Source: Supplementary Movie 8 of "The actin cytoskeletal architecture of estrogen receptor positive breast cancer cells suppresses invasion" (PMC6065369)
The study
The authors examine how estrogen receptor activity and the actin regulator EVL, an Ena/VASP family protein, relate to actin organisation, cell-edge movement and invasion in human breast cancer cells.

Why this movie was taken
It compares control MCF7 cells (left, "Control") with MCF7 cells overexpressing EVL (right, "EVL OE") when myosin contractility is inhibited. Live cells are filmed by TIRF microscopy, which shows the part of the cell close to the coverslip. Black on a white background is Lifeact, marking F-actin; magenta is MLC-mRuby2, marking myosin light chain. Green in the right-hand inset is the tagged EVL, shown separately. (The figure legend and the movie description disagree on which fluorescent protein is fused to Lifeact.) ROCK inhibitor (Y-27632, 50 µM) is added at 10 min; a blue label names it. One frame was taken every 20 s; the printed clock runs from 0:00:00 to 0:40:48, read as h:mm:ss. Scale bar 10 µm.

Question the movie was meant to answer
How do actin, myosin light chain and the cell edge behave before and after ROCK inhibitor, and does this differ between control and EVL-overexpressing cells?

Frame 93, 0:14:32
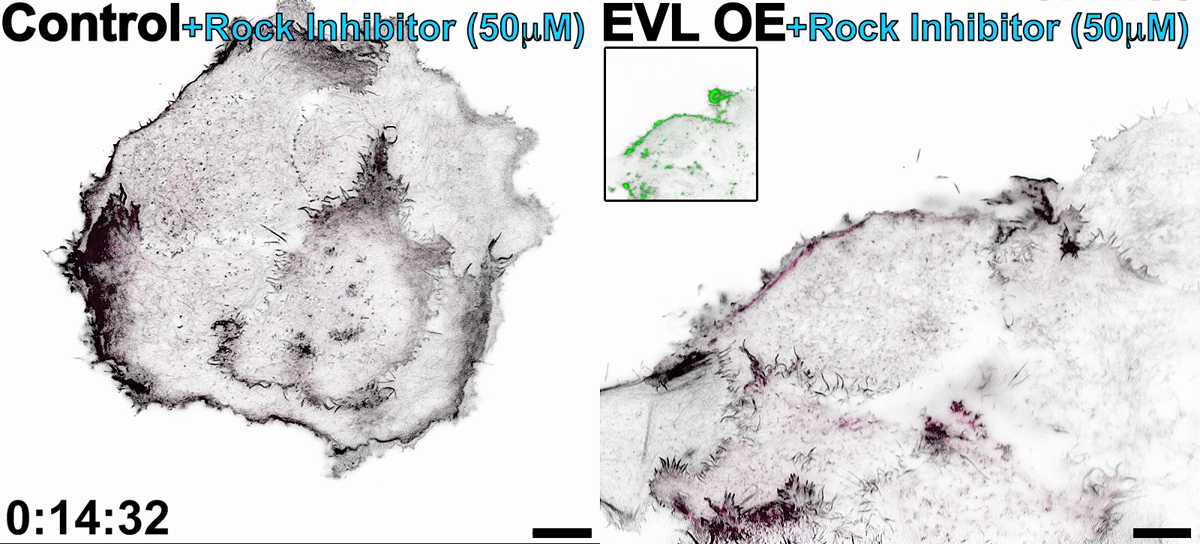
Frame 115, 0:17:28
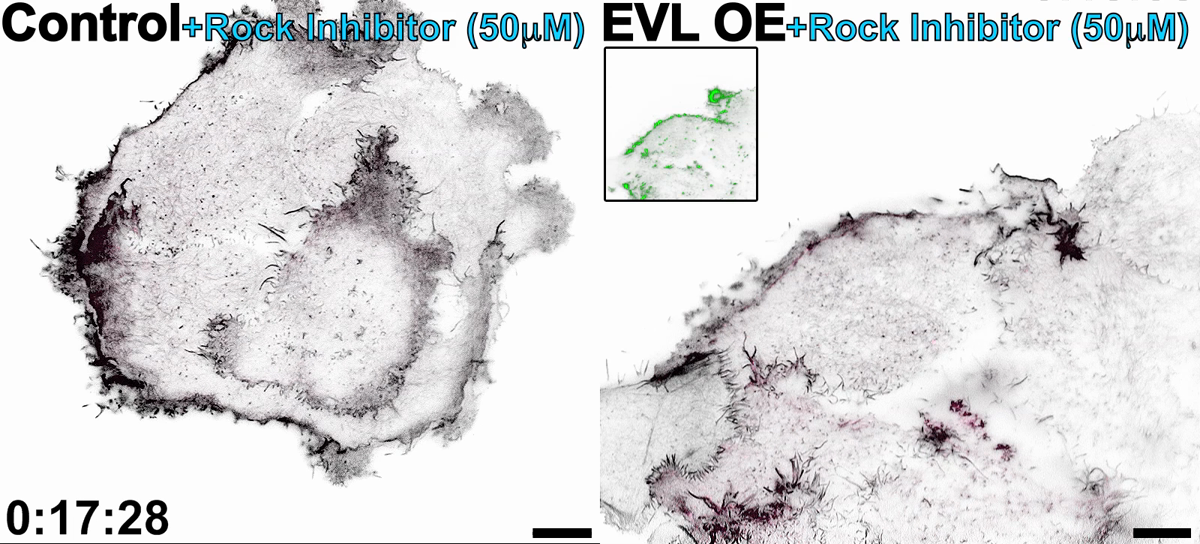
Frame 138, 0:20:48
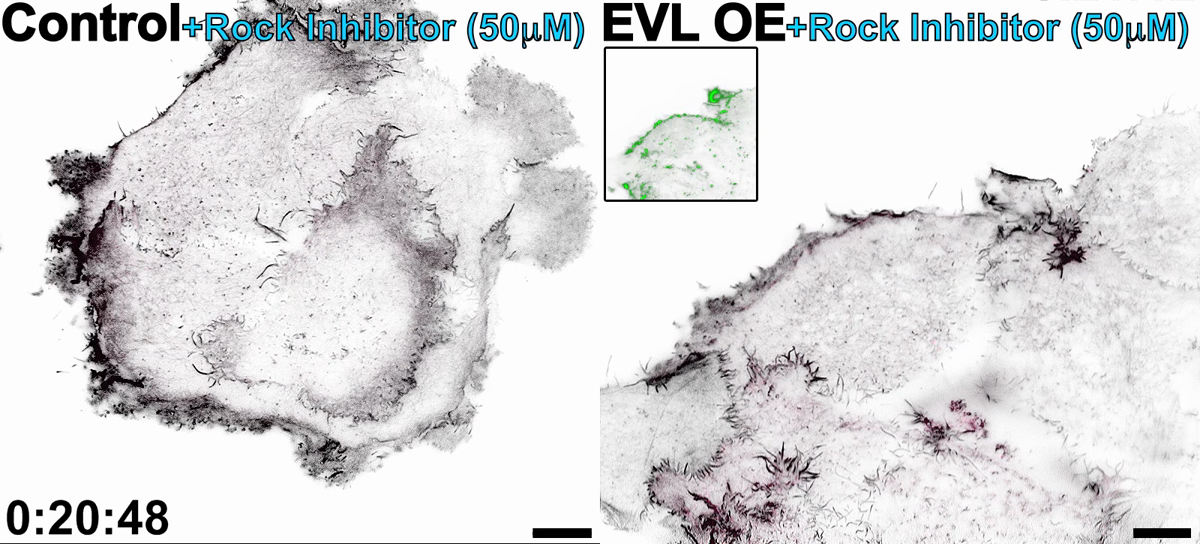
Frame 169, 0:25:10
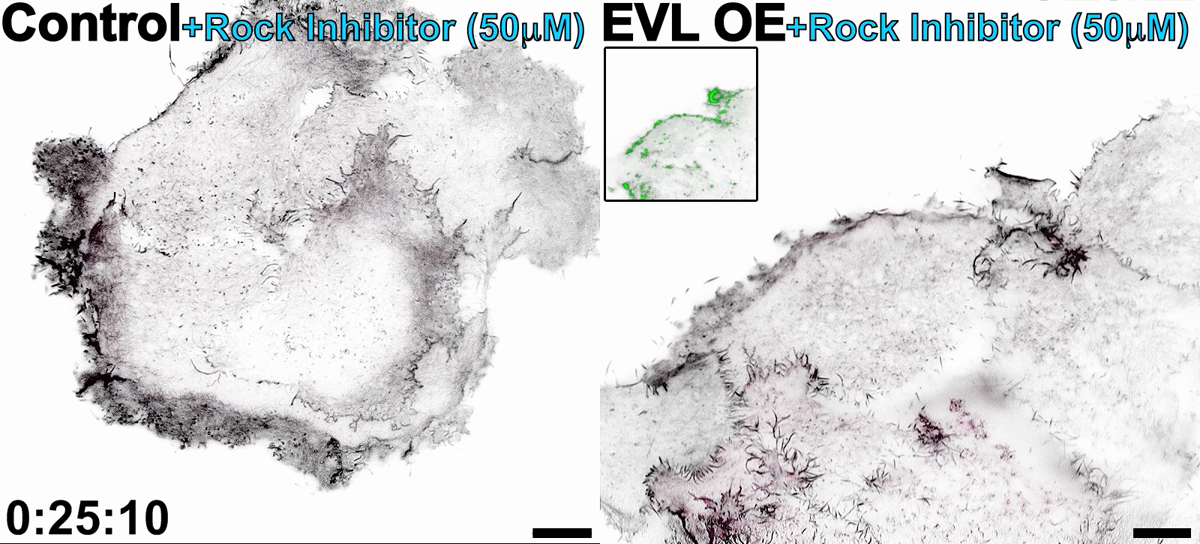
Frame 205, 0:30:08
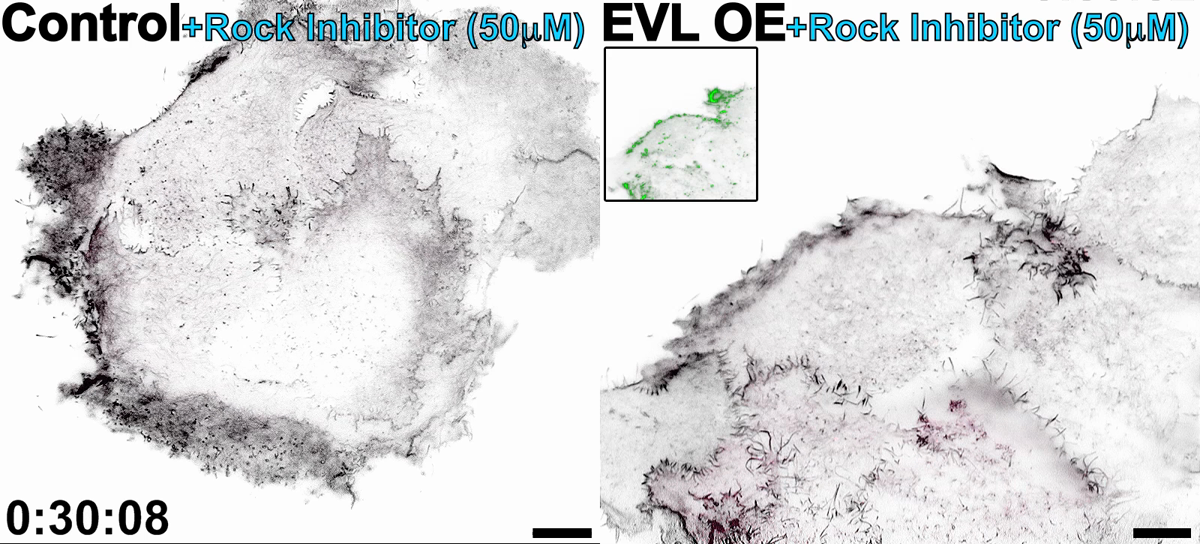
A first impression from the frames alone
The EVL group may spread into internal gaps instead of outward. A broad zone between the cells gives almost no basal actin signal at baseline. After the drug it gradually fills with grey actin, blurred streaks and border-like lines, while the outer arch hardly moves. The control does the reverse: its interior pales as its periphery gains actin. Inference: relaxed EVL cells may still spread, but under or between neighbours, so measuring only the outer edge would miss it. Basal membrane settling into the TIRF zone could give the same picture.

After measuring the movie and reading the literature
EVL cells fill inner gaps, starting before drug
In two of two films, groups of breast cancer cells making extra EVL filled gaps between neighbours, but filling began before the contraction-blocking drug, and after the drug their outer edge advanced about as far as their inner edges, so they did not spread inward instead of outward.

EVL is said to quiet breast cancer cells by building contractile actin bundles along the outer rim. The source paper tests this with one line across the outer edge, before and after blocking ROCK. The first reader suggested that the relaxed EVL cells spread instead into gaps between neighbours. Two things this needs cannot be tested here: no control at the same dose has a gap, and there is no untreated EVL movie.

The filling is real. In Movie 8 one pale zone of about 246 µm2 goes from 4% to 96% actin-positive in 40 minutes, while background is flat and the arched cell dims. The control interior pales, as described.

It repeats in the one other EVL movie. In Movie 9 a bay of bare glass is crossed by a sharp-edged sheet carrying actin and myosin, arriving later farther from the border. That is crawling, not settling. Movie 8 is mixed: one arm shows a sharp actin comb, another greys diffusely, and arrival barely follows depth. I give spreading about even odds as its larger part.

The interpretation fares worse. Filling begins before the drug in 2 of 2 EVL movies: a third of Movie 8's zone by 9.5 minutes, and 43% of Movie 9's bay. Movie 8's diagonal arm does fill mainly after drug, and at a strict threshold the rate rises, so the drug may help.

Nor do the cells spread inward instead of outward. With proper edge lengths, Movie 9's bay edge advances 2.15 µm after drug and its outer edge 1.57 µm; in Movie 8 the arch advances about 1.75 µm, against a capped 2.1 µm in the gap. My first figures overstated how still the outer rim was. The clear contrast is before drug, in Movie 9 only: 1.25 µm inside, 0.08 µm outside. Compared with controls, EVL outer edges still gain far less: 1.8 against 6.7 µm in Movie 8, which agrees with the paper.

Movie 5, without added EVL, shows one hollow widening, but dose and shape differ.

The paper's figures contain these images (Fig. 5f, Supplementary Fig. 5f) but analyse the outer edge alone. Crawling into epithelial gaps, favoured when myosin is blocked, is known. What is left is small: EVL-rich clusters still close inner gaps, and an inner edge can protrude while the outer rim is quiet. Matched control gaps with membrane labels would decide whether EVL has any part in it.

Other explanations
1. Ordinary gap closure, not caused by drug or EVL: about 60%, and it overlaps the best explanation. For: pre-drug start in 2 of 2 EVL movies. Against: Movie 8's diagonal arm fills mainly after drug. 
2. Basal membrane settling into the TIRF field: about 35% as the main cause in Movie 8, under 5% in Movie 9. For: zone slightly above background at baseline, diffuse greying, weak depth correlation. Against: sharp comb in Movie 8 and sharp front over bare glass in Movie 9. 
3. Whole-panel focus or display change: about 3%. Some blur near drug addition, but arch and lower cell dim while the zone brightens. 
4. Geometry, since EVL panels have gaps and the two controls do not: cannot be excluded. Movie 5's one MCF7 hollow widened, 8,888 to 32,026 px, but at another dose and partly by interior thinning. 
5. Original reading, inward instead of outward after drug: about 10%. Against: inner and outer EVL edges advance by similar distances after drug and outward area was gained in Movie 8.

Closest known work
Nearest: PMC4510701 (passages opened). MDCK gaps close by crawling or actomyosin cable; weakening the cable favours lamellipodia, and blebbistatin makes crawling dominant. Same: protrusion into gaps with contractility reduced. Differs: MDCK, no EVL, no outer rim compared. 
PMC7810754 (passages opened): basal lamellipodia seal under an extruding MDCK cell; blebbistatin increases them. Differs: dying cell, no EVL. 
PMC4320108 (passages opened): local lamellipodia close small endothelial gaps after thrombin. Differs: cell type and stimulus. 
PMC5066228 (abstract in search only): Mena11a dampens protrusion; no gaps. 
PMC6065369 (source, opened): outer edge only. 
Left as new: only that EVL-overexpressing MCF7 clusters do this too (2 of 2), and that in Movie 9 an inner edge protruded before drug while the outer rim was still.

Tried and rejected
Focus or display change: rejected by reference boxes. Settling as sole cause: rejected for Movie 9, not for Movie 8. Drug as trigger: rejected by pre-drug filling in 2 of 2 EVL movies. Inward instead of outward after drug: not supported once area is divided by true contour length. My earlier statement that the outer rim barely moves after drug is withdrawn: a check overestimated edge length. Net control advance is unreliable at higher thresholds (-0.64 µm at 20 in Movie 8) because the control interior pales, so gained area is used. First automatic mask caught only part of the Movie 8 zone. EVL inset too small to decide. Ten searches found nothing on EVL and gap filling.

